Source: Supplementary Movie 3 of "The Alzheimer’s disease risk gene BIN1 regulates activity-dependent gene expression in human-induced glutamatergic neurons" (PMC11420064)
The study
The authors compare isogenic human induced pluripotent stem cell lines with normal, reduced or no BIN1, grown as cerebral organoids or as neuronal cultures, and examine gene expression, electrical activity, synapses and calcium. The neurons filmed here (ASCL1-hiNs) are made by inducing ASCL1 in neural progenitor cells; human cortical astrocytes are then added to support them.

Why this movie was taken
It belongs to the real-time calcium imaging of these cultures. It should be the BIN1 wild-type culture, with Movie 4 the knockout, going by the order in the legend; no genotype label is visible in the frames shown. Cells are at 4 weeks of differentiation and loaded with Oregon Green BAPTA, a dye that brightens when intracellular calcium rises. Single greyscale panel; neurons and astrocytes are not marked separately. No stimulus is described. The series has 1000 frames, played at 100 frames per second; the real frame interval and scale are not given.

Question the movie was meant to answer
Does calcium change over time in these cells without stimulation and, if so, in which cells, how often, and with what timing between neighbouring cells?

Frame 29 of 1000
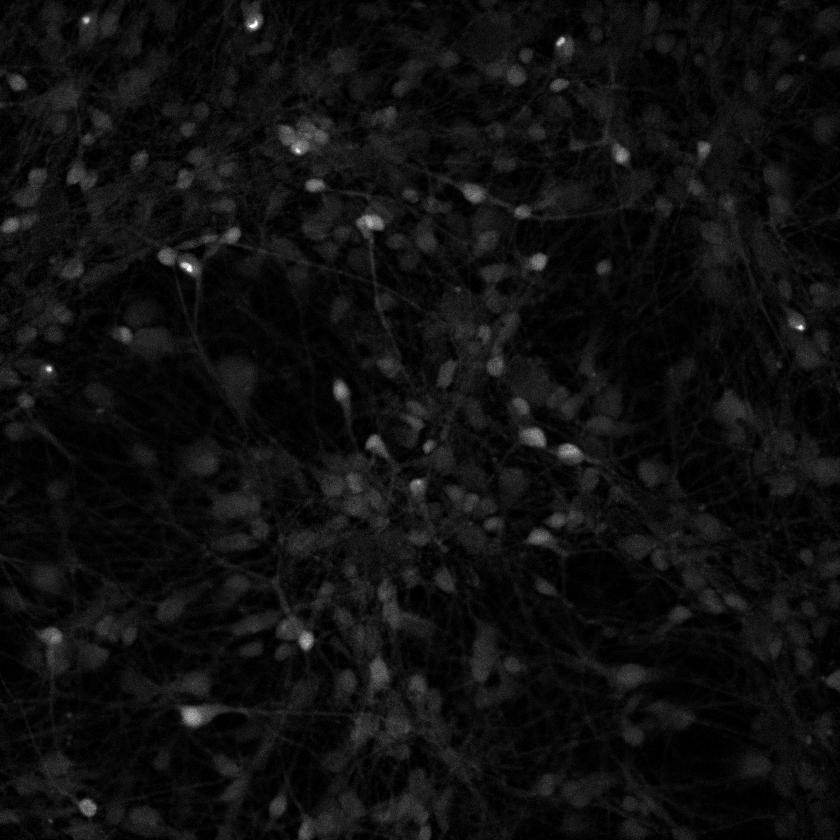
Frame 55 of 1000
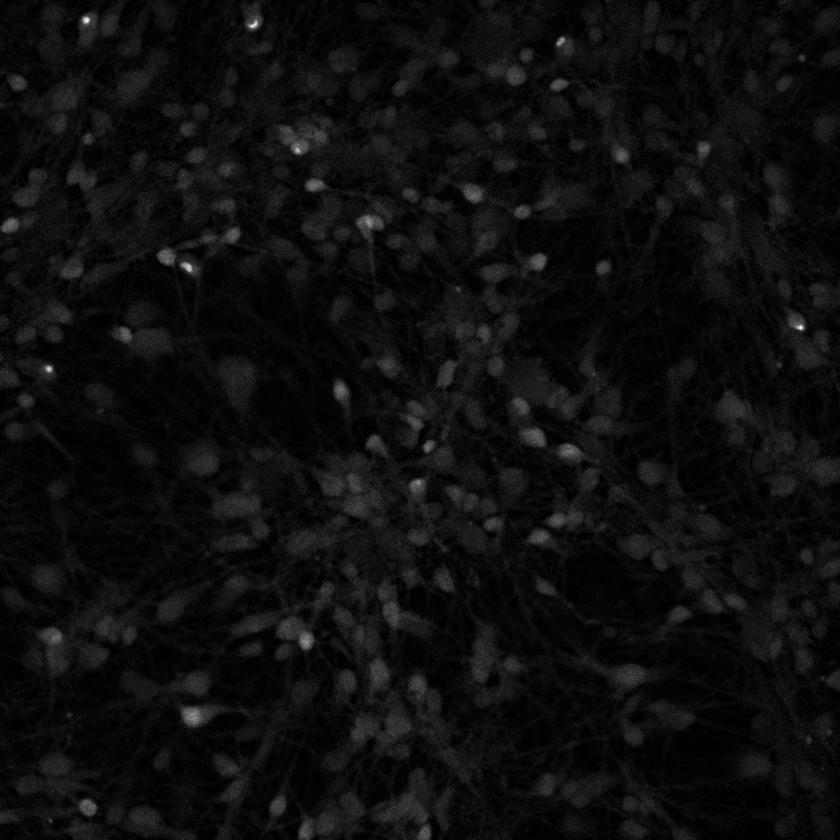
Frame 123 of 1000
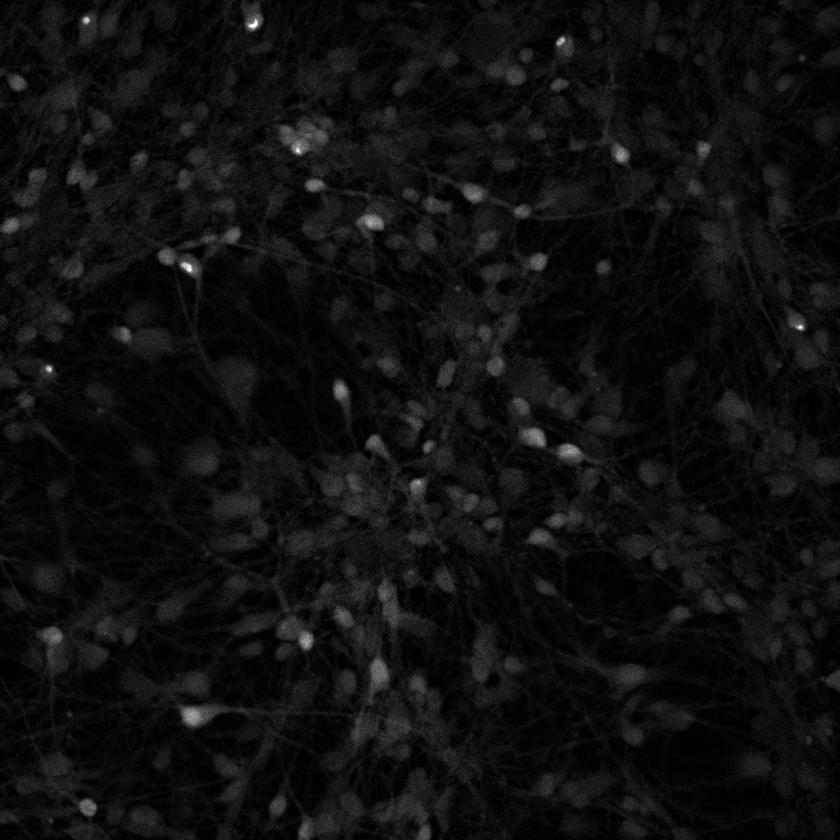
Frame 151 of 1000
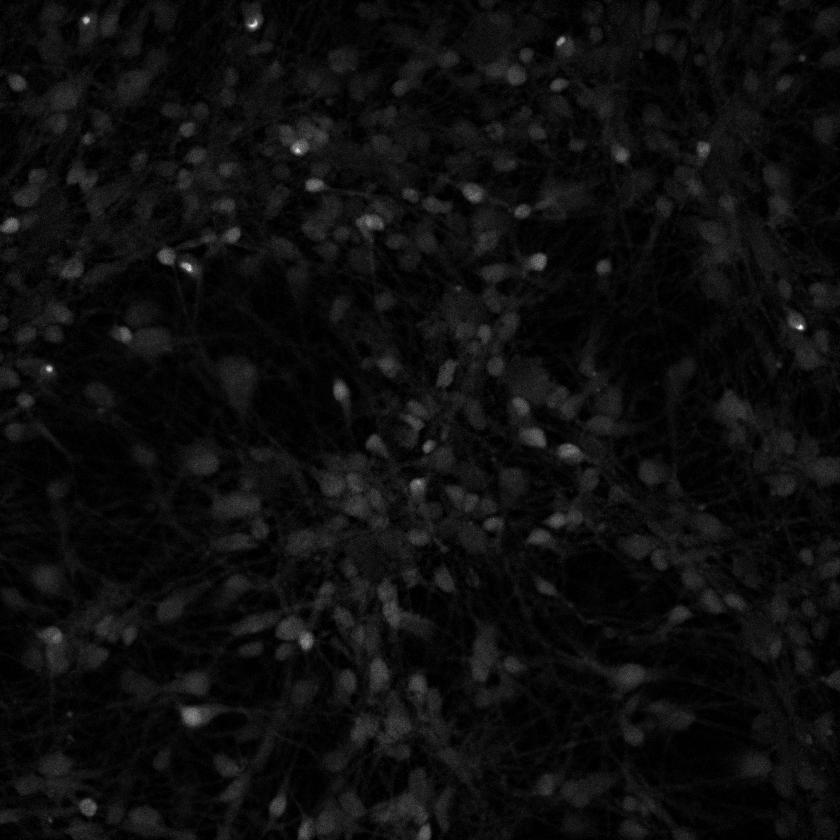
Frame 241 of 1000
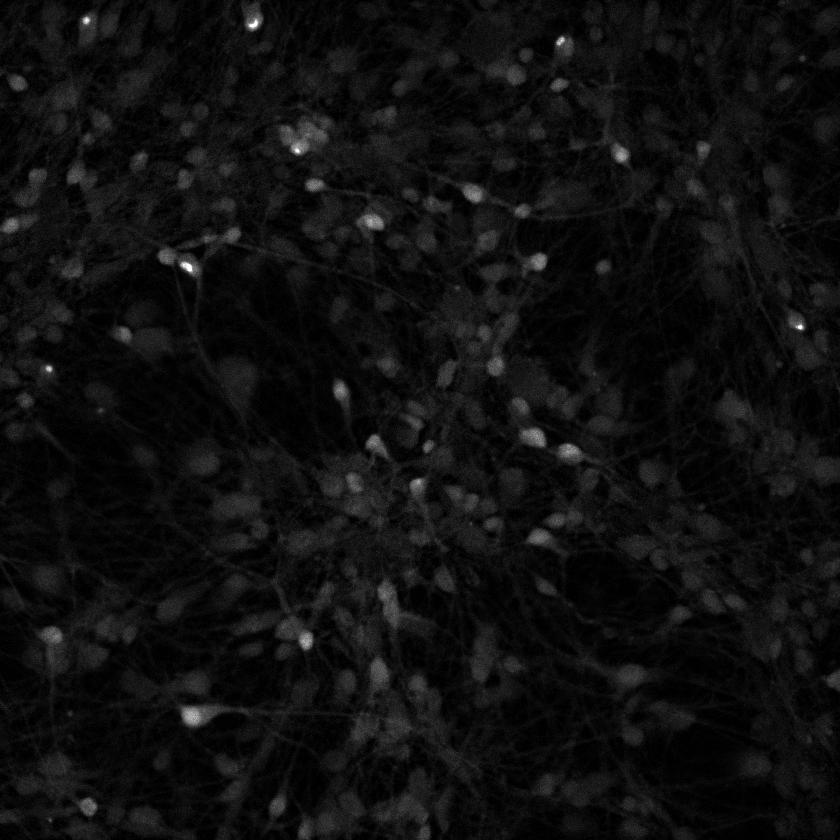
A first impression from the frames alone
One neuron joins roughly every second network burst, then slips phase. Seen: this process lights in burst 1, skips 2, fires late and alone after 3 (peak about frame 252), skips 4, joins 5, skips 6, joins 7 and 8, and skips 9. That is near-alternation through seven bursts, then a slip. Its own events fall near frames 30, 252, 501, 769 and 869, so the first three gaps are 220 to 270 frames, about two network intervals. The tapering soma over it joins all nine. Inference: the cell may have a long recovery or weak drive and follow the network about 2:1, rather than joining at random. At burst 8 it is among the first to rise, so it is not simply a weak late follower. Nine bursts cannot exclude chance.

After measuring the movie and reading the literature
One neuron joins only some network bursts
In a dish of human neurons that brighten together about every 23 seconds, one cell took part fully in four of nine bursts, fired about 3 seconds late in one and was silent in the other four, but nine bursts are too few to tell a roughly every-second-burst rule from chance.

Nothing here tests mechanism: there is one movie of nine bursts, with no patch, fill or marker. The count is 1 cell: on time in 4 of 9 bursts, late in 1, silent in 4.

Bright neurons rise together about every 116 frames, or 23 s at the stated 5 Hz. Subtracting bursts that the cell misses from those it joins leaves a small body and one long process, partly hidden by a brighter tapering soma. The process rises 11 to 13 noise SD in bursts 1, 3, 5, 7 and 8, stays at noise level in 2, 4, 6 and 9, and is silent otherwise. Averaging the misses reveals no small calcium response. The body follows the same pattern once its neighbour's light is removed; the neighbour fires in all nine. In burst 3 the cell fires 2.8 s late. In the other four it rises slightly before the network half-rise, and its process is earlier than most thin processes, though its body is only average in burst 5. Drift and saturation do not explain this.

The 2:1 reading remains open. Nine of 126 orders alternate as well (p = 0.07). Counting the late event as a miss gives p = 0.50, and allowing for choice among 14 intermittent units gives p = 0.26. The cell does tend to join after longer gaps since its own event: 103, 212, 248 and 270 frames for joins, 88, 97, 128 and 142 for skips. Chance orders lean that way too (p = 0.10), and no single recovery time fits. Its smallest event follows its shortest gap, which favours graded recovery. The 14 units together do not alternate (p = 0.28), and the network does not switch between two states. A free-running clock is unlikely (p = 0.003).

Movie 4, presumably knockout, has many intermittent cells. Its 16 sparsest avoid consecutive bursts modestly after bias correction (p = 0.014), but its 75 intermittent units together do not alternate, and some show long plateaus or off-phase events. One field per genotype allows no genotype claim.

The paper reports synchrony and pooled frequency and kinetics, not which cell joins which burst. Cycle-skipping neurons are known, most closely in Tritonia. I read this as a clear example of variable all-or-none recruitment, with alternation neither shown nor excluded. Hundreds of bursts would decide.

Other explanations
1. Long own recovery giving about 2:1 following (about 20%). For: near-alternation through seven bursts; AUC 0.875; smaller event after the 100-frame gap. Against: join at 103 but skips at 128 and 142; p 0.07-0.50 uncorrected, 0.26 after selection.

2. Own slow oscillator, partly entrained (about 10%). For: first three gaps 226, 246, 269; one event off-phase. Against: four of five onsets lie within 3 frames of a network onset (circular shift p = 0.003); fifth gap 100 frames. This rules against a free-running clock, less so against an entrained one.

3. Whole-network alternation (about 2%). Against: no active pixel outside this cell fully separates bursts 1, 5, 7, 8 from 2, 4, 6, 9 at the threshold used. Weak single-cell differences do exist.

4. Bleed-through, focus or motion (about 2%). Against: isolated process, noise-level skips, drift at most 0.65 px.

5. Astrocyte (about 1%). Against: rise within a few frames, burst-locked; no marker, so not formally excluded.

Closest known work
NEAREST: PMC3398049 (opened; passages): Tritonia swim network. Same: most neurons burst every cycle while about 11-12% join late, leave early or skip cycles, also seen in dye-free recordings. Differs: mollusc motor program, spikes, no 2:1 rule in the passages read. Left as new: only a human induced-neuron example with a late event and near-alternation that chance can give.

PMC6129845 (opened; passages): preBotC slice with OGB-1. Same: irregular cells in a network rhythm, tending to activate early. Differs: mouse brainstem, cell-type question.

PMC5827754 (opened; passages): refractory period after inspiratory bursts. Same idea of recovery; differs: population level.

PMC6739638 (opened; passages): human ESC organoid-derived cultures with synchronous bursts plus individual activity; no single-cell skipping order in what I read.

PMC7573570 (opened): no relevant passage found.

PMC4815764, PMC13583218, PMC3795681: titles and openings only; leads, not tests.

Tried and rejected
Whole-network alternation: no separated pixels outside the cell. Pooled alternation: none in wild-type (14 units, p = 0.28) or in all Movie 4 intermittent units (75, p = 0.27). My first draft called the recovery idea contradicted and put the chance of finding such a pattern by selection at 64%; direct tests give AUC 0.875 with p = 0.10, and selection p = 0.26, so both statements were withdrawn. First KO anti-repeat test (for example 10 against 20) was biased: baseline before the next burst was 0.30 of event height after a join, 0.04 after a skip. Rise-based detection left a weaker effect; wild-type sparse cells were too few (2-4). Process lead over somata may reflect faster rises in thin processes; the thin-segment control kept it early, but the body is median in burst 5. All-join rates of 61% (WT, 38 seeds) and 29% (KO, 52 seeds) are one field each, seeds not deduplicated, threshold-dependent: no genotype claim.

